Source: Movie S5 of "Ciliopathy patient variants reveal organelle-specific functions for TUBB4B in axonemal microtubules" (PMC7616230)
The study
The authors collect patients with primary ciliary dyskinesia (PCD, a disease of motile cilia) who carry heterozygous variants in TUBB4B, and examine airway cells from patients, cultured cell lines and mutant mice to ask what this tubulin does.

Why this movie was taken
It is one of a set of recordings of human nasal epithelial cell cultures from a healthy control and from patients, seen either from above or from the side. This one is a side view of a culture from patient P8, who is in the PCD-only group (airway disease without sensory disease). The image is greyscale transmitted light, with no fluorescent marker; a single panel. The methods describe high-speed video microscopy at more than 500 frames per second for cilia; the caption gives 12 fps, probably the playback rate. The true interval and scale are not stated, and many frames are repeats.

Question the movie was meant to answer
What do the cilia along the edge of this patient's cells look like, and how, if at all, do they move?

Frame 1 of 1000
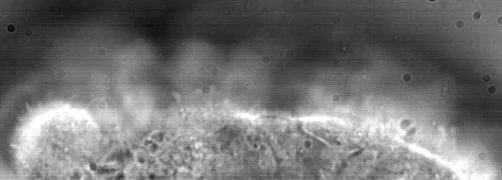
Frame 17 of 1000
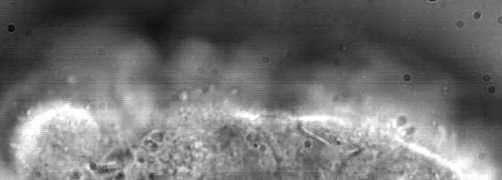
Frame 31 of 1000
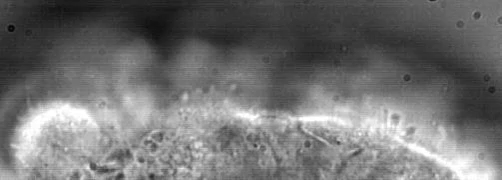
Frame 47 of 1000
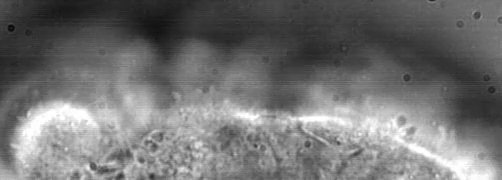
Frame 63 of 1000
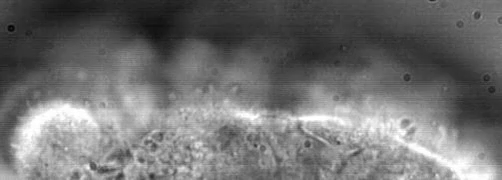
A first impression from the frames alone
The strokes look reciprocal: the way back retraces the way out. In the kymograph each rest episode of the round body is a near mirror-symmetric cup. The edges that mark its arrival and departure have similar slope and shape in all 16 excursions. The outer-shoulder cilium likewise goes shaft, spike, point, curl, then back through point, spike, shaft, with fall and rise of similar duration. Established fluid physics says a reciprocal stroke at low Reynolds number moves almost no net fluid, however long it pauses at either end. If this holds in three dimensions, these cilia would be motile but ineffective because of stroke shape, in addition to being few. The notes mention the similar rise and fall but not this consequence. A single side view cannot exclude an out-of-plane recovery path.

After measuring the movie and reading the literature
Patient cilium's swing nearly retraces, at uneven speeds
In one movie of cells from a patient with a tubulin mutation, the clearest bulb-tipped structure swings back along almost the same visible path it took out, but at a different speed, and the recordings cannot show whether this stops it moving fluid.

Three tests that the claim needs cannot be run on these movies: a three-dimensional tip path, flow beside a cilium, and a healthy single-cilium baseline. The top view of the same patient drifts and has no clean isolated cilium, and the control side view is too dense. One part of the observation also came out wrong: the strokes are not symmetric in time.

A normal airway cilium moves fluid because its ways out and back differ; the fast effective stroke runs higher than the slow recovery. The first reader proposed that two structures in this patient's culture do not do this.

For the round bulb on the sloping border, the visible path largely supports that. Sixteen swings were found and fifteen scored. Out and back differ by 0.28 px on a sideways swing of about 10 px, with the return lower in 14 of 15. The gap is real: reciprocal surrogate movies give almost none, and a planted 0.3 px is recovered. Its sequence of images also retraces within the surrogate limit. The outer-shoulder cilium is compatible with retracing, but the limit there is coarser, about 7% of its arc.

Timing differs. The bulb is slower out in 15 of 15 excursions, 5.8 against 4.2 kept frames. The outer cilium takes 2.1 against 3.0. The kymograph probably looked symmetric because its line lies near the rest end, where the speeds match. In a simple fluid at this scale only shape matters, so timing neither proves nor refutes reciprocity.

The claim should not be widened. Of six single structures, two match reciprocal surrogates and four show larger offsets. Strong frame blending by video compression could also make those offsets, so they do not prove a normal recovery stroke either. The same check removed a neck difference that I had counted against reciprocity. No other movie showed the effect (0 of 4), and in patient P1 the strokes are irregular.

Seen, then: one clear, nearly retracing swing. Inferred: a splayed, bulbous tip, as in the P8 electron micrograph, leaves no distinct recovery shape. Untested: poor pumping.

The paper describes sparse, short, slow cilia and plots beat frequency for another patient. Stiff, reduced-amplitude beating is a recognised PCD pattern, and out/back durations are established measurements. The nearest work, tip tracking of healthy single cilia, finds a maintained gap. What is new here is a modest measurement on one structure from a TUBB4B patient.

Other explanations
1) Out-of-plane recovery stroke projected onto the same line. For: several tips change focus and brightness during the stroke. Against: nothing decisive; the top-view movie that could test it was not scorable. About 40%.
2) Normal stroke shrunk so its gap is small. For: caption says short cilia. Against: 0.3 px is resolvable, and the faster phase runs nearer the cell, opposite to the normal fast-and-high effective stroke. About 15%; overlaps the main explanation.
3) Bleb or debris carried passively by an unseen cilium. For: a static dark body lies beside it. Against: a neck points toward the surface and tilts with it (a check images). About 15%.
4) Playback or codec artefact. For the body's near retrace: no mirrored playback, and blending opens shape loops rather than closing them; under 5%. For the neck difference and the offsets of the other structures, blending remains a live explanation.
5) Symmetric timing: rejected. Unequal speed does not itself break reciprocity in a Newtonian fluid at low Reynolds number (established physics), so the refuter 'faster one way' does not test the claim.

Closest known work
Nearest: PMC6197291 (opened). Single mouse tracheal cilia, tip bead tracked in 3D: fast effective stroke higher than recovery; back-and-forth motion of a rigid body gives no net flow. Same: argument and method. Different: healthy demembranated cilia, which keep the gap; even under trapping it was 'not a simple back-and-forth motion'.
PMC3562218 (opened): out/back durations, pauses, angle and area swept in human PCD. Path separation is not among its 12 parameters; no TUBB4B.
PMC8471803 (opened): lists stiff, reduced-amplitude beating as a PCD pattern.
Not opened: PMC4518617 (tip following plus beads in PCD); PMC4241991 (scallop theorem fails in non-Newtonian fluid).
Left as new: a number for path retrace and timing asymmetry in one bulb-tipped structure from a TUBB4B p.P259S patient.

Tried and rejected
Mirrored or looped clip. Codec lag as source of the centroid gap: not supported. Neck difference as evidence of non-reciprocity: withdrawn, blending of 0.3 makes more. Path offsets of other cilia as proof that they are non-reciprocal: weakened, blending of 0.5 covers them. Right-shoulder loops (q = -0.36, -0.76): overlapping structures. S3 as single-cilium control: confounded. S4 as out-of-plane test: not scorable. First tile script gave no output. Static patches give |q| 0.13-0.24, so small q means something only where a periodic signal dominates.
Tests the claim needs: centroid path and timing (run; path mostly for, timing against); shape retrace with surrogates (run; 2 of 6); sensitivity of the tracker (run; passes); healthy single-cilium baseline, 3D path, tracer flow (cannot be run on these movies).

